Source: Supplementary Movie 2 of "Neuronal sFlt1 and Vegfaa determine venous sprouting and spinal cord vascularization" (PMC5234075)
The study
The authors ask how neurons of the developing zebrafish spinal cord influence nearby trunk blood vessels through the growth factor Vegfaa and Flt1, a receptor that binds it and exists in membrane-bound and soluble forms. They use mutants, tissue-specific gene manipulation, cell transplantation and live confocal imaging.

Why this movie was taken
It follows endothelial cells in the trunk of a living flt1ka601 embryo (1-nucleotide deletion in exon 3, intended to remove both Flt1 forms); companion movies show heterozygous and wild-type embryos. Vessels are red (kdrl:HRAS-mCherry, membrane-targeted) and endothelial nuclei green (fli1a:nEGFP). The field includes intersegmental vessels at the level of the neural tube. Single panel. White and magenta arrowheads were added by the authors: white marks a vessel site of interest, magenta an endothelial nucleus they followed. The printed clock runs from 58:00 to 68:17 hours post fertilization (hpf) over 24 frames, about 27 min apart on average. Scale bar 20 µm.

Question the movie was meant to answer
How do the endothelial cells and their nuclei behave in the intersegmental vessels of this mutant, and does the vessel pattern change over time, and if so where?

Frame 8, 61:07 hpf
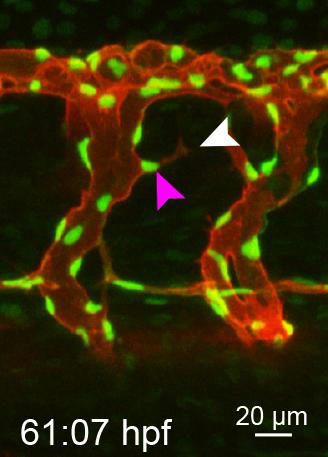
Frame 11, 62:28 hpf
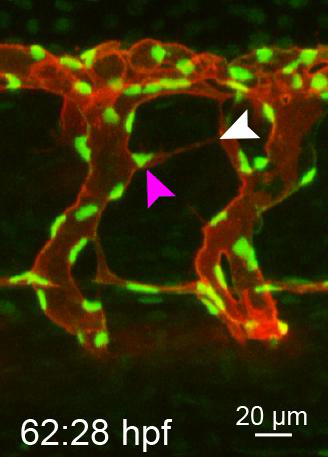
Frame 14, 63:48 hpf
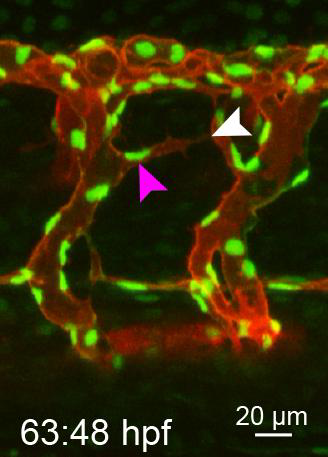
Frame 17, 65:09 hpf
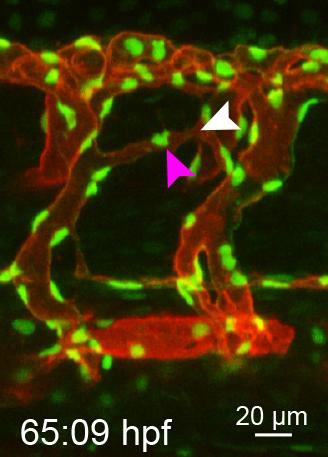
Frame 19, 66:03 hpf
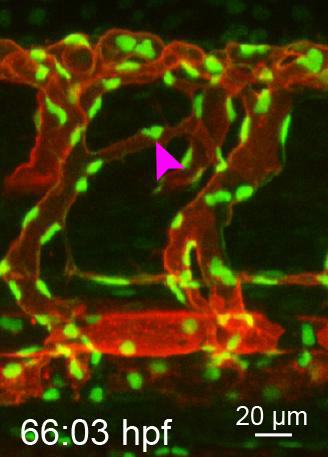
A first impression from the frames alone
Apparent contact comes first; thickening and entry of the nucleus follow. The process stays thin while exploring and reaches the target at about 62:01-62:28. Only afterwards does it thicken from its base (to 63:48) and take in the nucleus (to mid-span by 65:09). Inference: contact may act as a checkpoint that turns a reversible probe into a permanent branch, through anchoring, tension or junction signalling. Lack of Flt1 might instead make the process persist regardless of contact. This is one event, so the order may be coincidental.

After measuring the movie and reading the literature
New vessel bridge touches first, then thickens
In one zebrafish lacking Flt1, a thin vessel sprout appeared to touch the next vessel before it thickened and its nucleus moved along it, but one sprout in a half-mutant fish thickened without any visible contact and then withdrew.

The tests a contact checkpoint needs were not possible here: depth data showing contact, many sprouts of one genotype, or cutting the target. The one partial test available came out against a strict version.

In this flt1 mutant a vein sends a process to a side branch of the neighbouring vessel. In this single contacted sprout (1 of 1), the tip is free to 61:34 and meets the branch in projection at 62:01. Sustained widening follows from the base: 4.1 µm at 62:28, 5.9 µm at 62:55, 7.4 µm at 63:22 and 9.6 µm at 64:42, while the target end stays near 4 µm until 64:15. The process was not uniformly thin beforehand: frame 7 reached 5.5 µm near the nucleus and frame 8 reached 7.2 µm at the branched tip.

The nucleus is less simple than the first reader said. Between 59:47 and 60:41 the green signal rounds, spreads and reappears as two nuclei, and the tracked area roughly halves. This looks like a cell division, though I did not track it. One daughter lies at the sprout root before contact. After contact it first moves back about 5 µm, then travels about 20 µm to mid-span between 63:48 and 65:09 and stops. Only that travel follows contact, after a wait of 1 h 47 min.

The heterozygote movie supplies one measured sprout with no visible target. It thickened modestly, to about 5-6 µm near its base, its nucleus bulged off the wall, and it then withdrew. So thickening does not strictly require visible contact. That nucleus never entered the span, but genotype and length differ. The sampled wild-type frames show no bridge.

The source paper already pictures the order: Fig. 3i-j appears to show this bridge thin with the nucleus at its base, then thick with the nucleus near mid-span. It reports about 55% patent and 45% retracting sprouts. I found no timing against contact in what I read.

Contact before junction and lumen building is the standard account; stabilisation of connections has been studied in zebrafish; and in brain vessels nuclei advance before connection.

My conclusion is ordinary maturation of a connecting sprout. What is seen is an order in one event. The cause is untested, and recovery after an apparent division is a serious alternative to contact as the trigger.

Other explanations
1. Time, elongation or recovery after an apparent cell division (about 30%): the daughter cell thickens and moves on its own clock. For: apparent division at frames 5-7, about 80 min before contact; long delay between contact and travel; heterozygote thickening without visible contact. Against: the one measured sprout without visible contact never carried its nucleus into the span in about 13 h, but genotype and length differ.

2. Strict checkpoint, contact required for thickening (about 5%). For: order in 1 event. Against: 1 of 1 measured heterozygote sprout thickened with no visible target. Survives only with unseen 3D contact or a genotype difference.

3. Lumen pressure or flow widening the base: a possible mechanism within the best explanation. For: base-first widening. Against: the heterozygote also widened near its base. Untested; no flow marker. The authors' response says ectopic sprouting needs blood flow.

4. Artefact: unlikely for widening, which is progressive over frames 11-14 and before the frame 15-16 jump; a real concern for exact contact time and for part of the travel distance.

5. Flt1 loss makes processes persist regardless of contact: not testable with one mutant movie; 45% retraction in mutants speaks against a general form.

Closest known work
Nearest opened: PMC5234075 (source). Same event, fates and nuclear position at initiation. What is left: the measured timing in one sprout, and the heterozygote counter-case.

PMC8380458 (Rasip1, opened in passages): anastomosis proceeds from filopodial contact to junction ring, luminal pocket and lumen. Same: contact before morphogenesis. Differs: embryonic DLAV, no nuclear entry.

PMC8977097 (Svep1, opened in passages): stabilisation of connections in zebrafish; cites Nesmith et al. 2017 for low Flt1 and more stable connections. Differs: no nuclear timing in the passages read. Nesmith (PMC5374355) could not be opened.

PMC12702683 (opened): brain tip-cell nuclei speed up in a directed phase before connection. Differs: opposite order to this bridge's mid-span travel.

PMC5123865 (opened in passages): similar venous ectopic sprouts that fuse and stabilise.

PMC10059686 (SUN1, abstract only): sprouts form but retract when SUN1 is depleted; a lead only.

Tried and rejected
- Corrected from my first version: the early 5 µm nuclear 'step' was described as movement off the wall. The halved area and the appearance of two nuclei make apparent division a likelier reading.
- Also corrected: that the process was uniformly thin before contact (frames 7-8 contradict it), and the backward nuclear shift in frames 10-12, which was left out.
- Raw nuclear x rejected because of drift of about 44 px between frames 5 and 20. Two registrations agreed within about 1 px in x, but both use the same movie and share its depth changes.
- Heterozygote column heights include the parent vessel near the base; half-maximum width was the check. Frame 16 (9.2 µm) is a local swelling beside the nucleus. Single early values of 5.3 µm (frame 12) and 6.9 µm at the tip (frame 10), and a fall to 3.9-4.0 µm by frames 24-25, mean the thickening is modest and reversible.
- Strict contact checkpoint rejected on 1 measured sprout without visible contact.
- Nesmith 2017 not readable; another guessed id unavailable.

